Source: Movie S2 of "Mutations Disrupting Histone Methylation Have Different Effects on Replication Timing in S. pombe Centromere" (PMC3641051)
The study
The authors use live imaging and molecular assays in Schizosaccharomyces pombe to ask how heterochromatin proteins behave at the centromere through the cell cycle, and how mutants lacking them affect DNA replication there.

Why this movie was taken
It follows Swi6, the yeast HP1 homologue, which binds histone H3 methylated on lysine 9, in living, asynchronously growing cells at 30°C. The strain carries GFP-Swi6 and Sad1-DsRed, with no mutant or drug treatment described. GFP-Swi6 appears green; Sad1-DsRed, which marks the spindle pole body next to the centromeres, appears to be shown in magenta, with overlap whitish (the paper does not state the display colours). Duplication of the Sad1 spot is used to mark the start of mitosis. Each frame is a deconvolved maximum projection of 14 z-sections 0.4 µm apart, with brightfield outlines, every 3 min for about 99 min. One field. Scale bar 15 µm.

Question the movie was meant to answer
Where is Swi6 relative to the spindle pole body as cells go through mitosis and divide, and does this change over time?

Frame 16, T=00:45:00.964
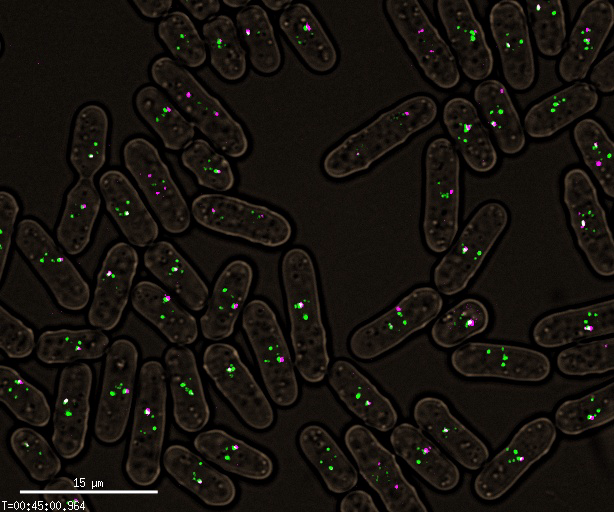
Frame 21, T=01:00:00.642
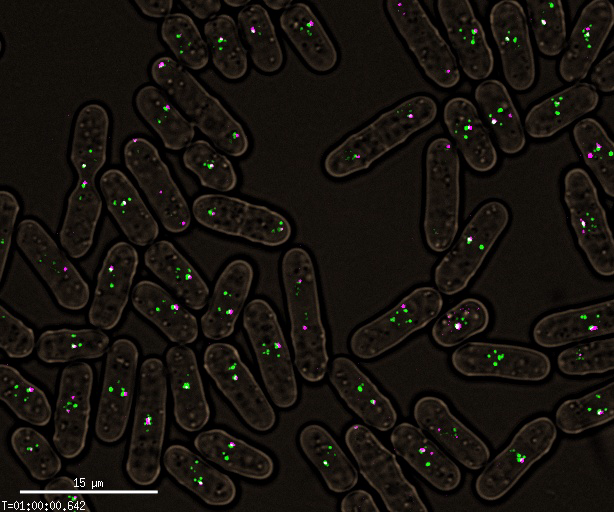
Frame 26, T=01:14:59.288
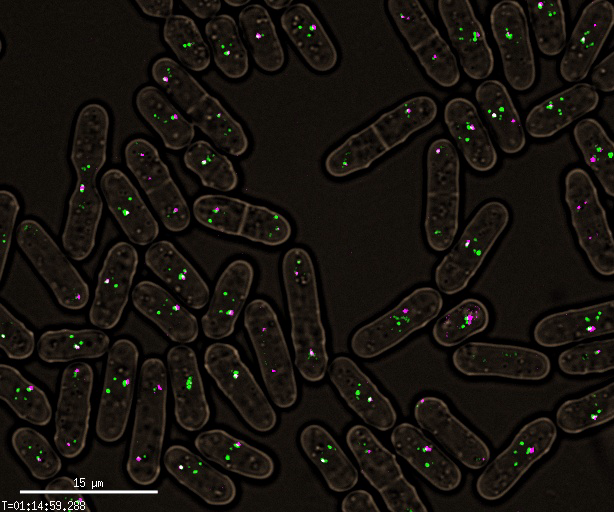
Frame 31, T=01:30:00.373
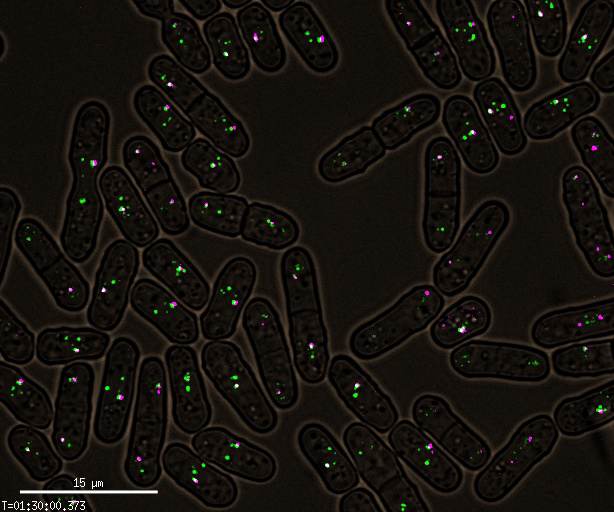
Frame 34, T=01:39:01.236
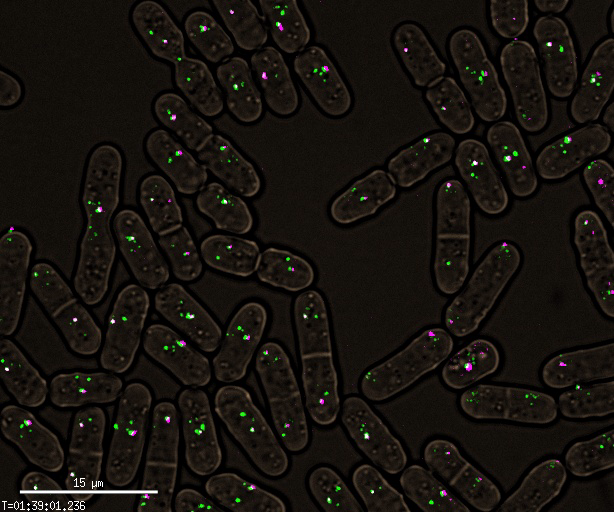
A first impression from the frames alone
Mating, SPB fusion and horsetail-like swings in a field where other cells are in mitosis. Seen: two cells taper toward each other, share a neck by about 48-60 min, and bring their Sad1-Swi6 pairs together. A single Sad1 spot is present by 69 min. It starts swinging around 81 min and moves up to about 8 µm in three minutes, with Swi6 foci strung out behind. The background describes only asynchronously growing cells, so a sexual event is unexpected. Known: S. pombe normally mates when nutrients, especially nitrogen, are limiting. Inference: the strain is mating-competent (homothallic or mixed), and the interval from SPB fusion to nuclear swinging is captured within about 20 min. The Swi6 focus that travels with the SPB may have changed from centromeric to telomeric chromatin, so SPB-linked Swi6 would not always mean centromere.

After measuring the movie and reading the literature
Two yeast cells mate in a mitosis movie
In a movie made to follow ordinary yeast division, one pair of cells fuses, their two spindle poles become one spot, and that spot then sweeps back and forth across both cells, as expected for a self-fertile strain that can mate and enter meiosis.

What could not be tested comes first: there is no membrane marker, no telomere or centromere marker and no dynein mutant, and the full event is seen in one pair of cells only.

Within that limit the first reader's observation holds. A wall line separates the two cells between 21 and 39 minutes and is gone by 57-66 minutes. The two spindle pole bodies approach unevenly from 8.9 to 0.54 µm, part to 1.64 µm, and from 69 minutes are one spot in 11 of 11 frames. Its Sad1 signal, 4386, is close to the summed signal of the earlier two, 4551, where one averaged 2276. This supports a merger but does not prove it: the display is near saturation, and 3-22% of other spots in the same frames are as bright.

After four quiet intervals the spot moves 2.7, 3.1, 1.4, 3.0 and 8.8 µm per three minutes, with reversals, visiting both cell bodies. Among other poles from frames 28 to 34, 385 of 432 steps matched within 2.5 µm, two matched further away and 45 could not be matched. That control cannot follow very long steps, the 1.4 µm step is unremarkable, and the last step (4.9 µm) crosses a stage jump. The passage of one pole through both cells is the strongest evidence that they have fused.

The surprise ends at Table S1: this strain is h90, homothallic, as the reader inferred. A second necked pair appears whole in frame 34, with one Sad1 spot and Swi6 in the neck. Its lower cell was born early in the movie. Sibling mating is normal in such strains. Neither other movie shows a zygote in the nine frames of each viewed. Why these cells mated on supplemented EMM is unknown.

The reader also proposed that the Swi6 riding with the pole has changed from centromere to telomere. The exchange is established for this stage, but nothing here shows it. A Swi6 focus stays within 0.35 µm of the pole in 34 of 34 frames, so there is no visible gap, and the number of trailing foci is too variable to help. The caution that a pole-linked Swi6 focus need not be a centromere is fair for mating cells. The paper scored cells by pole duplication, which this pair does not show, so Figure 1A is probably unaffected (inference).

The source paper does not mention the event. It is known karyogamy followed by horsetail movement; only the Swi6 label on one zygote is new.

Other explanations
1. Sisters failing to separate: about 1%. Against: rounded ends first touch, the wall line dissolves, the neck widens and two SPBs become one.
2. Two unresolved SPBs travelling together: about 3%. Against: one spot in 11 of 11 frames, moving as a unit. For: 0.4 µm z-steps, projection and saturation limit resolution, and the spot is elongated at 69-75 min, so completed fusion is not firm before about 75-81 min.
3. Mitotic spindle movement: under 1%. Against: one spot with reversals; mitotic cells in this field show two separating spots.
4. Drift or stage jump: under 1% for frames 28-33, where 1 of 368 control steps with a defined position exceeded 2.5 µm with a mutual match. The final step (33-34) is not relied on.
5. SPB-linked Swi6 is still centromeric during the swings: about 15%; the movie cannot decide.

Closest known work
Nearest: PMC5017736 (opened at passages). It describes conjugation, telomeres clustering at the SPB, centromeres detaching, karyogamy with a single SPB, and SPB-led oscillation. Same sequence; it uses telomere and centromere markers under nitrogen starvation, not GFP-Swi6 on EMM. Left as new: only a GFP-Swi6 record of one zygote.
PMC3673945 (opened): time-lapse of h90 wild-type zygotes from mating to meiosis II. Same process; tubulin and nuclear-envelope markers on starvation medium.
PMC8789285 (opened at passages): h90 lineages in which almost all matings of the standard isolate are between siblings; on sporulation medium.
PMC5674143 (opened at passages): defines the horsetail stage as telomere and SPB-led oscillation.
PMC4831013 and PMC3382715 (opened at passages): horsetail movement; the second uses Sad1 as SPB marker.
PMC10547172 (abstract only): homothallic cells normally need starvation; sam mutants do not.

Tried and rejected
The first step control used simple nearest neighbours and understates large moves; it was replaced by mutual matching, which still cannot follow steps longer than the distance between cells. Automatic neck width was inconsistent. The number of trailing Swi6 foci scatters from 3 to 8 between nearby frames and is not evidence of centromere release. Sad1 brightness alone does not identify a merged pole. A touching pair in the Chp1 movie is a closed contact formed by division in an h+ strain, and a bulged cell in the Cnp1 movie septates and divides. The second pair in Movie S2 could not be timed: its upper half is out of view until frame 34, and Sad1 in its lower cell is weak or absent in most frames. Searches for GFP-Swi6 through karyogamy gave no exact match, which does not prove absence.

